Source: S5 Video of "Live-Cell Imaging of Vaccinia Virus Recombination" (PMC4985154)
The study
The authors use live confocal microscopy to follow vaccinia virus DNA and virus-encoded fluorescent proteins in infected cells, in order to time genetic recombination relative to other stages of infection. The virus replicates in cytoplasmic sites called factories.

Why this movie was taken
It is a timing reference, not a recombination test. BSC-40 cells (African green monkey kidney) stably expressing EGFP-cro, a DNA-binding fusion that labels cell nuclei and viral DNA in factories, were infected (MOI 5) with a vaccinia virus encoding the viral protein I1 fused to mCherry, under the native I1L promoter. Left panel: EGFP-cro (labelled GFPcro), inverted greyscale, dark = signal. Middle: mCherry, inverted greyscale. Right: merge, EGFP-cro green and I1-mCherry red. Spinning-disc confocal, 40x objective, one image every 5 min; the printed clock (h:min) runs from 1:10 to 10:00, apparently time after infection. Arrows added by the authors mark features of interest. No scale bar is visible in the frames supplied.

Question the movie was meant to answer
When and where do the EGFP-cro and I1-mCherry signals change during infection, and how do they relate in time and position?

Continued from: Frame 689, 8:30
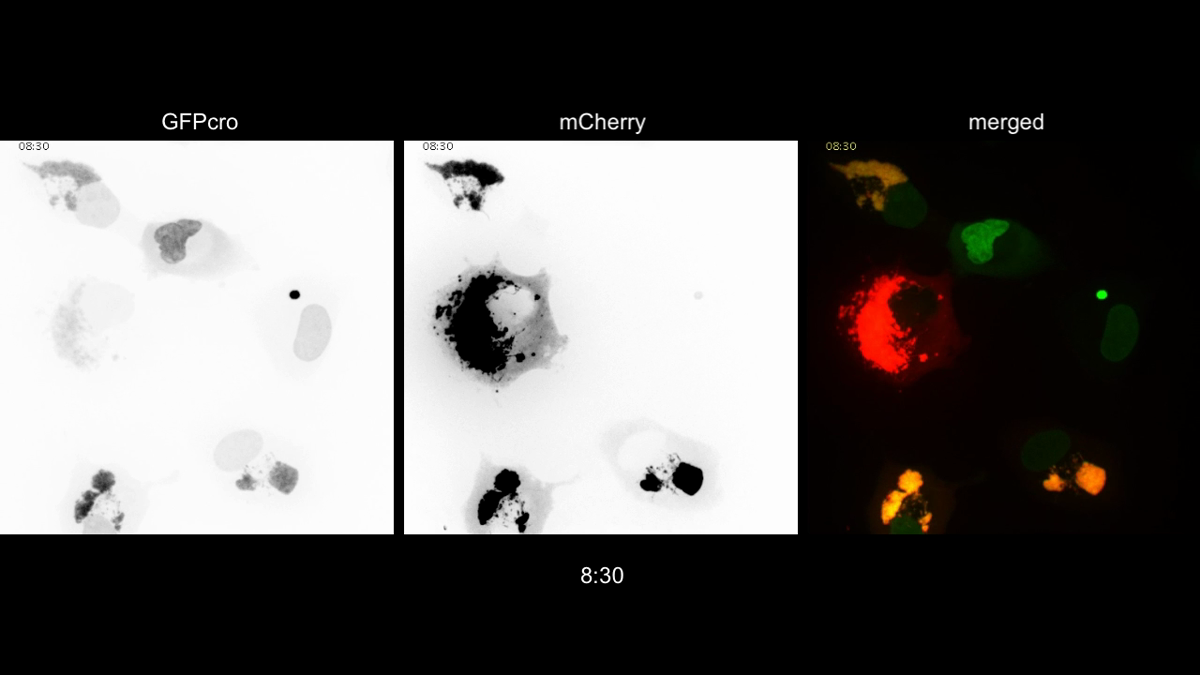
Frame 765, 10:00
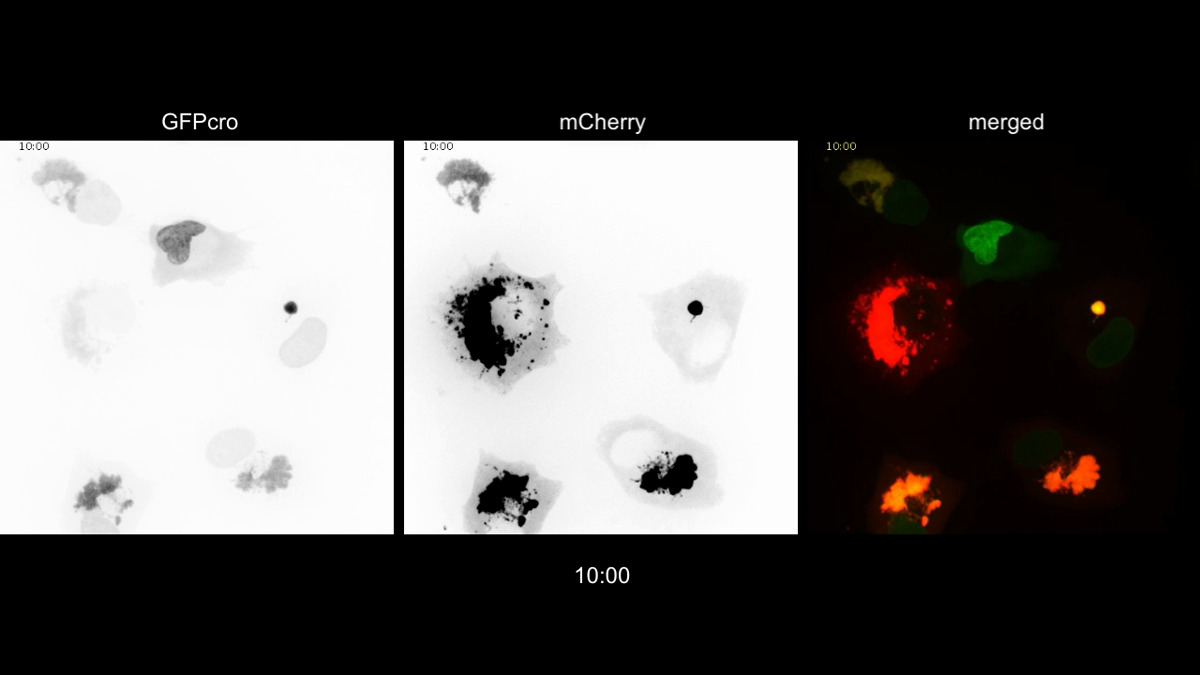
The right-hand cell confirms its switch to late expression. I1-mCherry climbs steadily from 8:35, saturates the display over its factory by 9:15 and fills the cytoplasm around an I1-poor nucleus by 9:30. A fine strand leaves the still-compact factory by 9:45, and EGFP-cro starts to pale by 9:50–10:00, making this the fifth cell to follow the sequence.

Older infections keep consolidating and dispersing. The bottom cell's adjoining factories form one mass, and the lower-right cell's last two draw together and appear joined by 10:00. In the dim cell, I1 puncta scatter further around and across the nucleus, probably as virions or factory fragments. The upper-left cell's I1 drops below saturation by about 9:10 and keeps falling, while I1 still rises in the right-hand cell; synthesis there may have waned so that bleaching, virion release or focus now dominates.

The upper-middle cell never forms a visible factory or I1. Its nuclear EGFP-cro fell by nearly half in the first 3 h of the movie but has held steady since, while the other nuclei kept fading. This suggests no productive infection, and argues against bleaching as the main cause of factory paling.

Overall, visible viral DNA precedes I1 by about 2–2.5 h in the four cells that can be timed, and I1 first concentrates on that DNA.

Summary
Vaccinia copies its DNA in cytoplasmic factories, and from other work, that replication permits late genes such as I1L. EGFP-cro showed the accumulating viral DNA; I1-mCherry reported late expression. At 1:10 EGFP-cro marked only nuclei and a faint cytoplasmic pool. Cytoplasmic puncta appeared at about 1:55 in the upper-left cell, 2:15 in the bottom cell (these left the field by 3:00), 2:45 in the dim cell, 3:40 in the lower-right cell and 6:30 in the right-hand cell. They grew into round factories, partly by fusion. I1 then appeared on them at about 4:25 (upper-left), 4:45 (dim), 5:55 (bottom and lower-right) and 8:25 (right-hand). As I1 rose, factories lost EGFP-cro, and the four older infections developed irregular factories that spread beside the nucleus, probably as virion assembly began. Soluble I1 reached the cytoplasm of all five cells, though only faintly in the upper-left one, and I1 puncta scattered widely in the dim cell. The upper-middle cell never showed infection.

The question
EGFP-cro changes first, in cytoplasmic factories usually near the nucleus; I1-mCherry follows about 2–2.5 h later in the four cells that can be timed, first detected on those factories. The 3:15 frame shows EGFP-cro sites without I1. At 5:30 the two leading cells have both signals together, while the bottom and lower-right cells have only EGFP-cro. The right-hand cell repeats the order: EGFP-cro alone at 7:25, both at 10:00. Later the signals diverge, with I1 intense where EGFP-cro fades. The movie answers order and position clearly, but exact intervals only partly: five infected cells can be followed, the bottom one is cut by the field edge, first puncta depend on probe brightness, mCherry maturation delays detection, and saturation hides peaks.

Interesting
1. Factories lose EGFP-cro as I1 accumulates, in all five infected cells, though barely in the last. I1 may displace the probe, packaging may hide the DNA, or host shutoff and bleaching may drain it. Displacement by the tag is not required: in the authors' S2 Video, factories also turn irregular and pale although that virus shows no mCherry signal, though its native I1 is presumably present. I1 is also known to recognise mismatched hairpin telomeres (PMC8956199), which makes genome-wide displacement less obvious. Repressing I1 or blocking assembly, with DNA FISH to measure genomes, would separate these.

2. Visible replication starts up to 4.5 h apart between neighbours, yet I1 follows after a similar delay: about 2.5 h in the upper-left cell, 2 h in the dim, 2 h 15 min in the lower-right and 2 h in the right-hand cell. Most asynchrony therefore seems to arise before replication, probably in entry, uncoating or early expression; the right-hand cell could even have been infected late. Tagged cores with an early-promoter reporter would locate the variable step.

3. The bright upper-middle cell stays factory-free, while its nucleus becomes indented by about 4:30 and lobed by 7:00, and the cell contracts. It may have escaped infection, blocked it early, or been stressed by neighbours. One cell cannot decide; an early-promoter reporter and mock-infected controls could.

